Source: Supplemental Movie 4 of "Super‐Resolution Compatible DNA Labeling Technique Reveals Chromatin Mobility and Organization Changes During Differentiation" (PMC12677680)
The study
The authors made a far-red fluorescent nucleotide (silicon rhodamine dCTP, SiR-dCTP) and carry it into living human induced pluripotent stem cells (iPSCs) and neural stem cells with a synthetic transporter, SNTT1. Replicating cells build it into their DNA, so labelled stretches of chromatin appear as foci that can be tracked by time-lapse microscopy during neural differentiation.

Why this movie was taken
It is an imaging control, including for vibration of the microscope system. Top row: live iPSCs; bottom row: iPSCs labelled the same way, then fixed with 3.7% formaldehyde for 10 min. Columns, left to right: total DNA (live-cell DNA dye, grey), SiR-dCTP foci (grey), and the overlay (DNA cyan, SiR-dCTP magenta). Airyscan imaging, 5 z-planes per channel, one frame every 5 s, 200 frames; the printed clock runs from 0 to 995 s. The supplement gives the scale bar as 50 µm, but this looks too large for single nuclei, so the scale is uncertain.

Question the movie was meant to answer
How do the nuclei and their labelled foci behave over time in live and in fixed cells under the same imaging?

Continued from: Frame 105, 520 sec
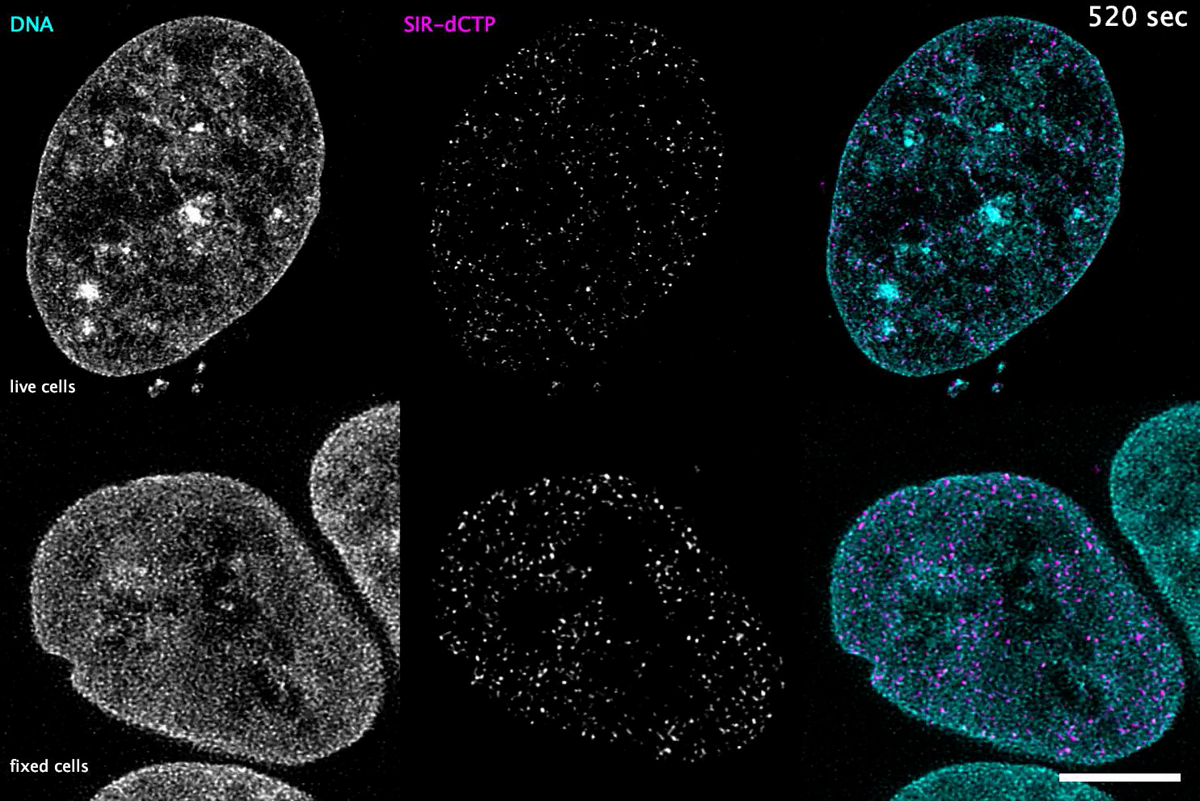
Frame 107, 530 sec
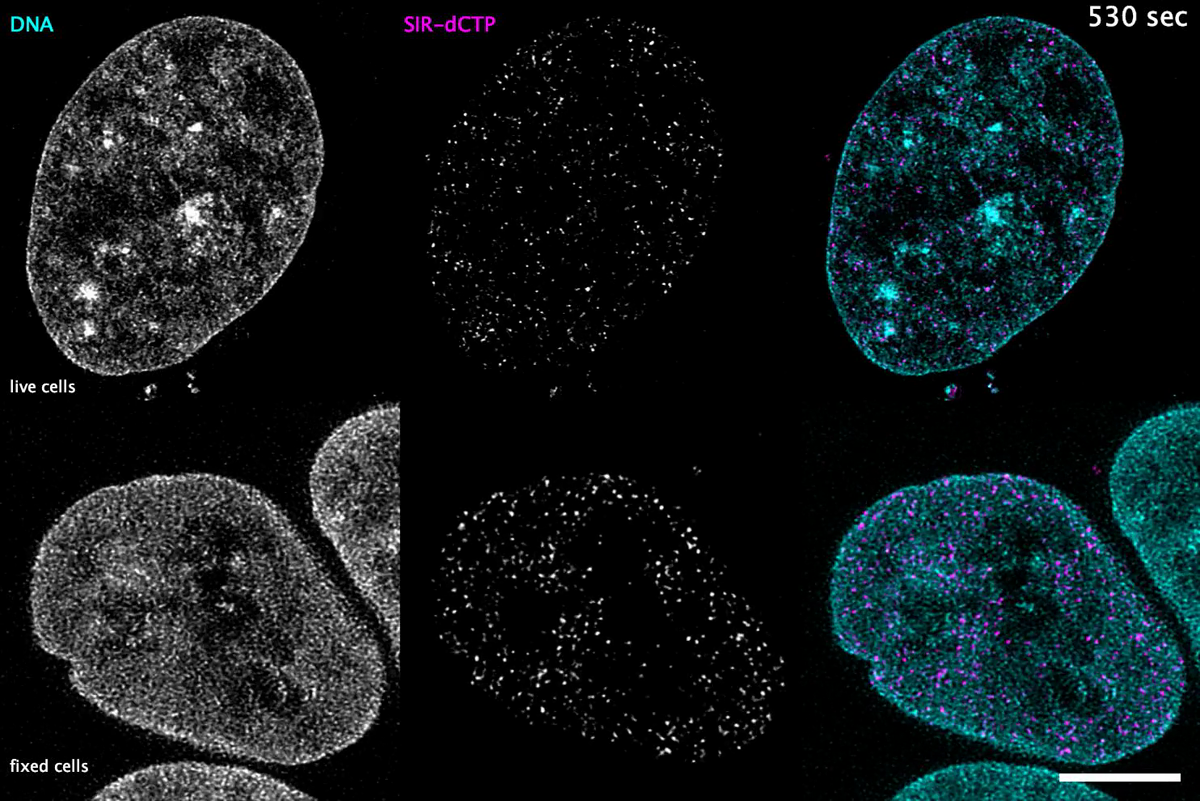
The live nucleus stays put over these ten seconds with its envelope still indented. The dent beside the right-hand clump keeps about the same depth at 520, 525 and 530 sec, so the local pressure continues, perhaps from cytoskeleton or a neighbouring organelle. The dense clumps hardly move, so the deformation remains local.

At 525 sec the whole nucleus is about a quarter brighter in the DNA channel for a single frame, as at 445 and 455, which makes the envelope and texture look sharper; the SiR-dCTP signal does not brighten. The strand beside the central clump dims at 530 but keeps its place, more like a change of contrast than a loosening fibre.

The cytoplasm stays active. Within five seconds the upper of the two dye-positive companions moves closer to the lower, and then both nearly stop; the larger cluster tightens and shifts sideways, mostly in the second half. These unequal steps fit independently moving organelles.

The fixed nucleus keeps its outline and main foci while its DNA grain flickers, so similar fine texture changes in the live nucleus need not mean chromatin remodelling.

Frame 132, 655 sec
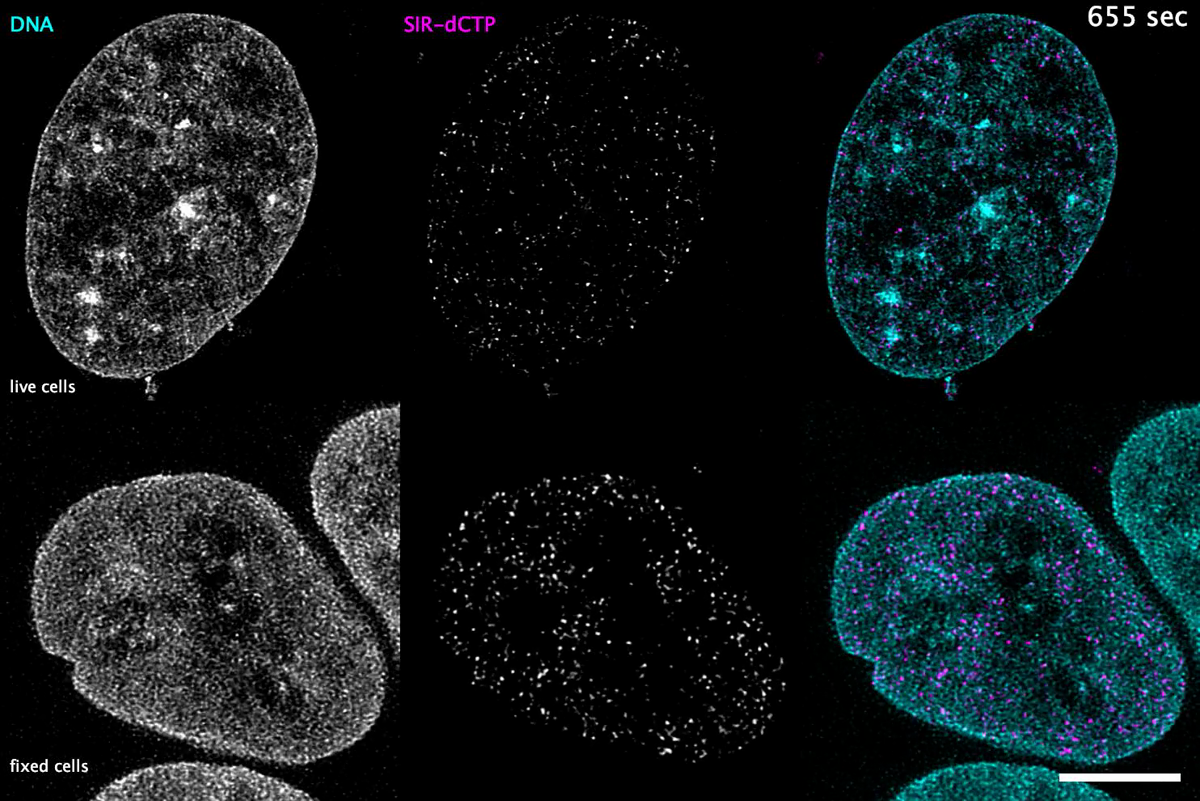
The live nucleus turns as a whole by about 5 degrees over these two minutes, while its chromatin keeps its arrangement. The upper clumps shift one way, the two lower clumps slightly the other, and the right-hand clump climbs toward the upper end, while the nucleus's long axis becomes more upright. Stage drift cannot produce this pattern. The turn is gradual; the upper clumps move mostly before 615 sec and the right-hand clump mostly after 570. In other cells, microtubule motors and actin turn nuclei through links across the envelope; one of these is probably acting here. The dent beside the right-hand clump smooths out by about 600, while the lower flank stays slightly flattened. The strand beside the central clump fades by 655, perhaps as it leaves the imaged planes.

The cytoplasmic specks regroup, some touching the lower envelope by 655.

Live SiR-dCTP signal is now below 40% of its starting value after a smooth decline, while DNA signal has dropped only slightly. Photobleaching explains this better than refocusing or label loss, although fixed foci have faded by only some 7%. The fixed nucleus neither turns nor rearranges its foci, so rotation must be subtracted before live focus movement can be read as chromatin motion.

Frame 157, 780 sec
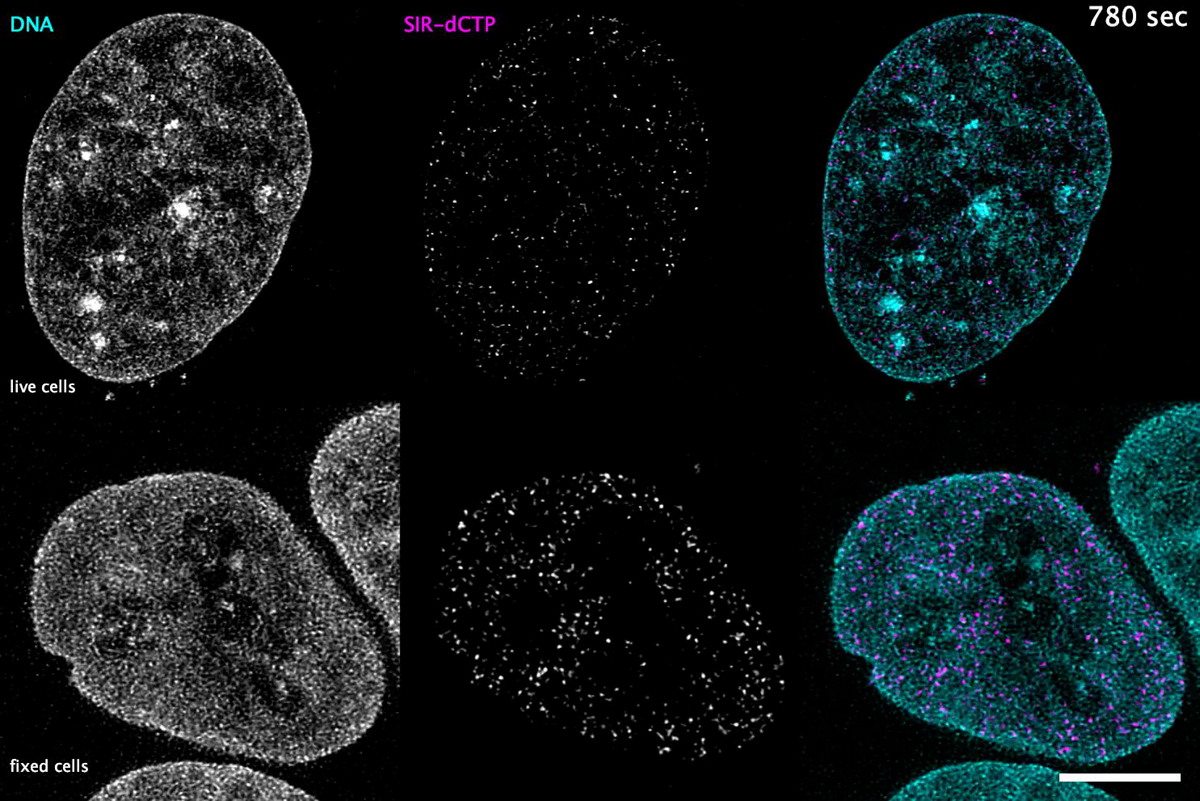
The live nucleus keeps turning in the same direction, by about another 5 degrees, so a sustained torque is probably acting on its envelope. The upper-left clump moves furthest, the two lower clumps swing the opposite way and the right-hand clump climbs, while the central one, nearer the pivot, moves less. Lines joining opposite clumps turn by similar angles, so the chromatin rotates almost as one body, as expected if lamina-anchored chromatin is carried with the envelope. The motion is gradual, with the right-hand clump climbing somewhat faster after 740 sec. The envelope, smooth beside that clump for about two minutes, is slightly dented there again from about 750, now below the clump, and also on the lower flank, so small deformations accompany the turn.

The cytoplasmic specks touching the envelope disappear and reappear separately; none is visible at 740, but three lie below the nucleus at 780, probably organelles crossing the imaged planes.

The fixed nucleus does not turn, and its foci hold their places while its DNA grain only flickers as noise. That rules out rotation shared by both recordings.

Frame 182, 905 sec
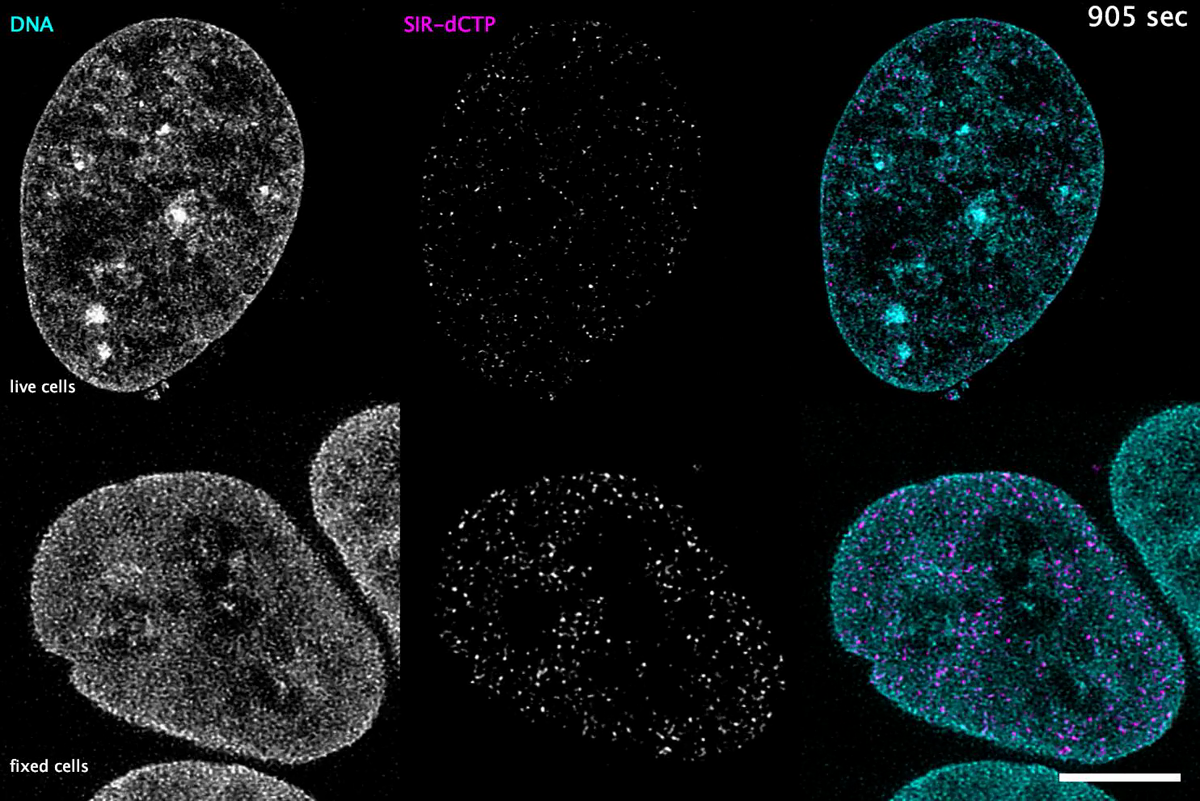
The live nucleus goes on turning the same way, by about 3 to 4 degrees, and also slides toward its lower end by 1 to 2% of its length. The upper clumps and two lower clumps still swing sideways in opposite directions, and the right-hand clump stays almost level while the others descend. Spacing between distant clumps changes by only about 1 to 2%, so the chromatin again travels nearly as one body. Most of this movement occurs by about 865 sec and then slows, suggesting the torque is weakening or resistance is growing.

The dent beside the right-hand clump nearly disappears at about 800 to 845, returns at 850 to 870 and is smooth by 880, so pressure there is intermittent. The lower flank flattens and shows a small inward fold.

Cytoplasmic specks drop out of view around 885; a cluster with faint SiR-dCTP signal touches the lower envelope at 905, probably mobile organelles entering the imaged planes.

The fixed nucleus keeps its notch and main foci, so shared vibration cannot explain the live turning.

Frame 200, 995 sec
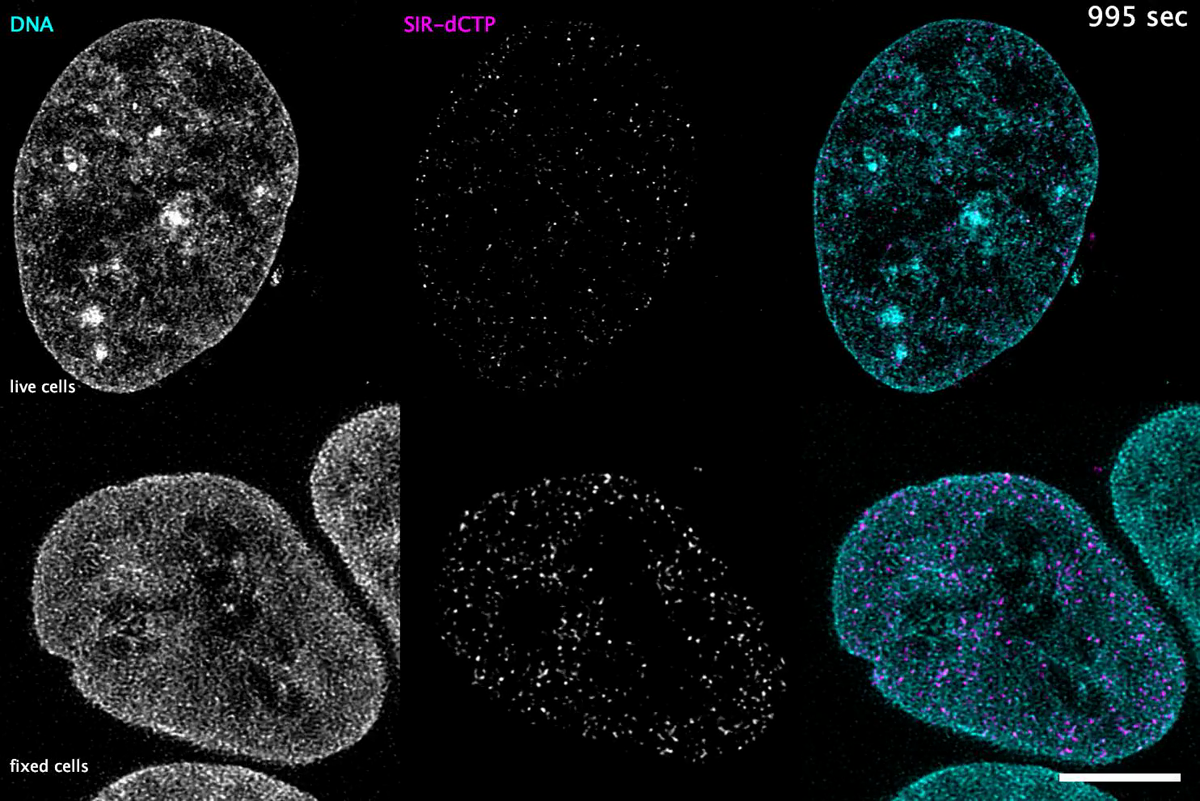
The live nucleus has nearly stopped turning and instead drifts sideways by about 2% of its width, mostly after 950 sec. All dense clumps travel the same way, the upper ones further than the lower two, leaving only about 1 degree of further turning. The torque has probably faded or met resistance. The dent beside the right-hand clump returns by about 940, varies in depth and is distinct at 995, so envelope load still comes and goes there.

Dye-positive specks appear on the right flank and leave view separately from those at the lower end. A SiR-dCTP spot outside the envelope at 995 lacks matching DNA signal, but it lies where a dye-positive speck sat 5 sec earlier, and a speck now lies further along the flank. The organelle probably moved between the two channel exposures, so this spot neither identifies the specks nor excludes channel leakage.

The fixed nucleus keeps its notch and foci to the end, drifting by less than 1% of its width, so lateral vibration is small there. Live foci have faded to about a quarter of their starting signal, yet those followed in the last minutes still jiggled more than the fixed ones relative to their neighbours.

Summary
SiR-dCTP built in during an earlier S phase marks chromatin held in a connected network, partly anchored to the lamina, so whole-nucleus movements carry the foci along. Early on, the live nucleus mainly slid sideways and deformed slightly, its clumps shifting roughly 4–8% of its width by 460 sec with almost no net turn. From about 500 sec it turned steadily in one direction, by about 7° at 655 sec and 16° at 995 sec, with only about 1° after 905. Clump order persisted. Most internal strain, a shortening of up to 7% along one line between clumps, was present before the turn, so the rotation itself was nearly rigid. Motors or actin pulling through the envelope probably supplied the force. The right flank was dented at about 445–590 sec and intermittently after 750. Within the network, live foci jiggled in a confined way while fixed foci did not. Cytoplasmic dye-positive specks moved independently. The fixed nucleus kept its outline, notch and foci; its flickering DNA grain was imaging noise. One-frame changes in live DNA texture at 360, 445, 455 and 525 sec were imaging effects, not remodelling.

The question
The movie answers this well for one nucleus per condition. At the nuclear scale, the live nucleus translates, deforms and rotates, while the fixed nucleus drifts by less than 1% of its width, so lateral system vibration cannot explain the live movement; drift peculiar to the live recording could add to its sliding. At the focus scale, live foci typically stepped about twice as far in 5 sec as fixed foci, relative to their neighbours. Over 5 to 60 sec their squared displacement rose two- to three-fold, far less than in free diffusion, but stayed flat in the fixed cell. This excess fits confined chromatin motion, as reported for labelled DNA in other human cells (PMC10617993), although local nuclear strain and some wrong links between foci may contribute. Total live SiR-dCTP signal fell smoothly to about a quarter while fixed signal lost only about 12%. Bleaching is likely, but why it was faster in the live cell is not shown. Live iPSC foci in Supplemental Movie 2 also faded, more than those in neural stem cells and neurons. If the scale bar is 5 µm, as in that movie, this nucleus is about 16 µm long and the live steps are about 50 nm.

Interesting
1. The flank dent does not turn with the nucleus. At about 480–590 sec it lay above the right-hand clump; after two smooth minutes it returned below the clump, which had climbed. Separate cytoplasmic pushes, or one structure past which the nucleus rotates, would both fit. Confidence is moderate. Label microtubules, actin and lamina together, then inhibit dynein or actomyosin.

2. Specks outside the envelope carry DNA dye, and some carry faint SiR-dCTP. Spots with SiR-dCTP alone lie where a dye-positive speck sat one frame earlier, so they probably reflect movement between channel exposures. Specks could be vesicles retaining the probe, mitochondrial DNA or cytosolic DNA. I am confident that they move independently, but not of their identity. Test with mitochondrial and lysosomal markers, unlabelled controls for channel leakage, and DNase after fixation.

3. The densest DNA carried about 1.8 times as many foci per area as the rest of the live nucleus, unevenly between clumps. The labelling pulse may therefore have reached some compact, late-replicating DNA, or dense regions may simply hold more DNA per area. Confidence is low to moderate, because some channel leakage is possible. Label at defined S-phase stages and compare with H3K9me3 and EdU in three dimensions.

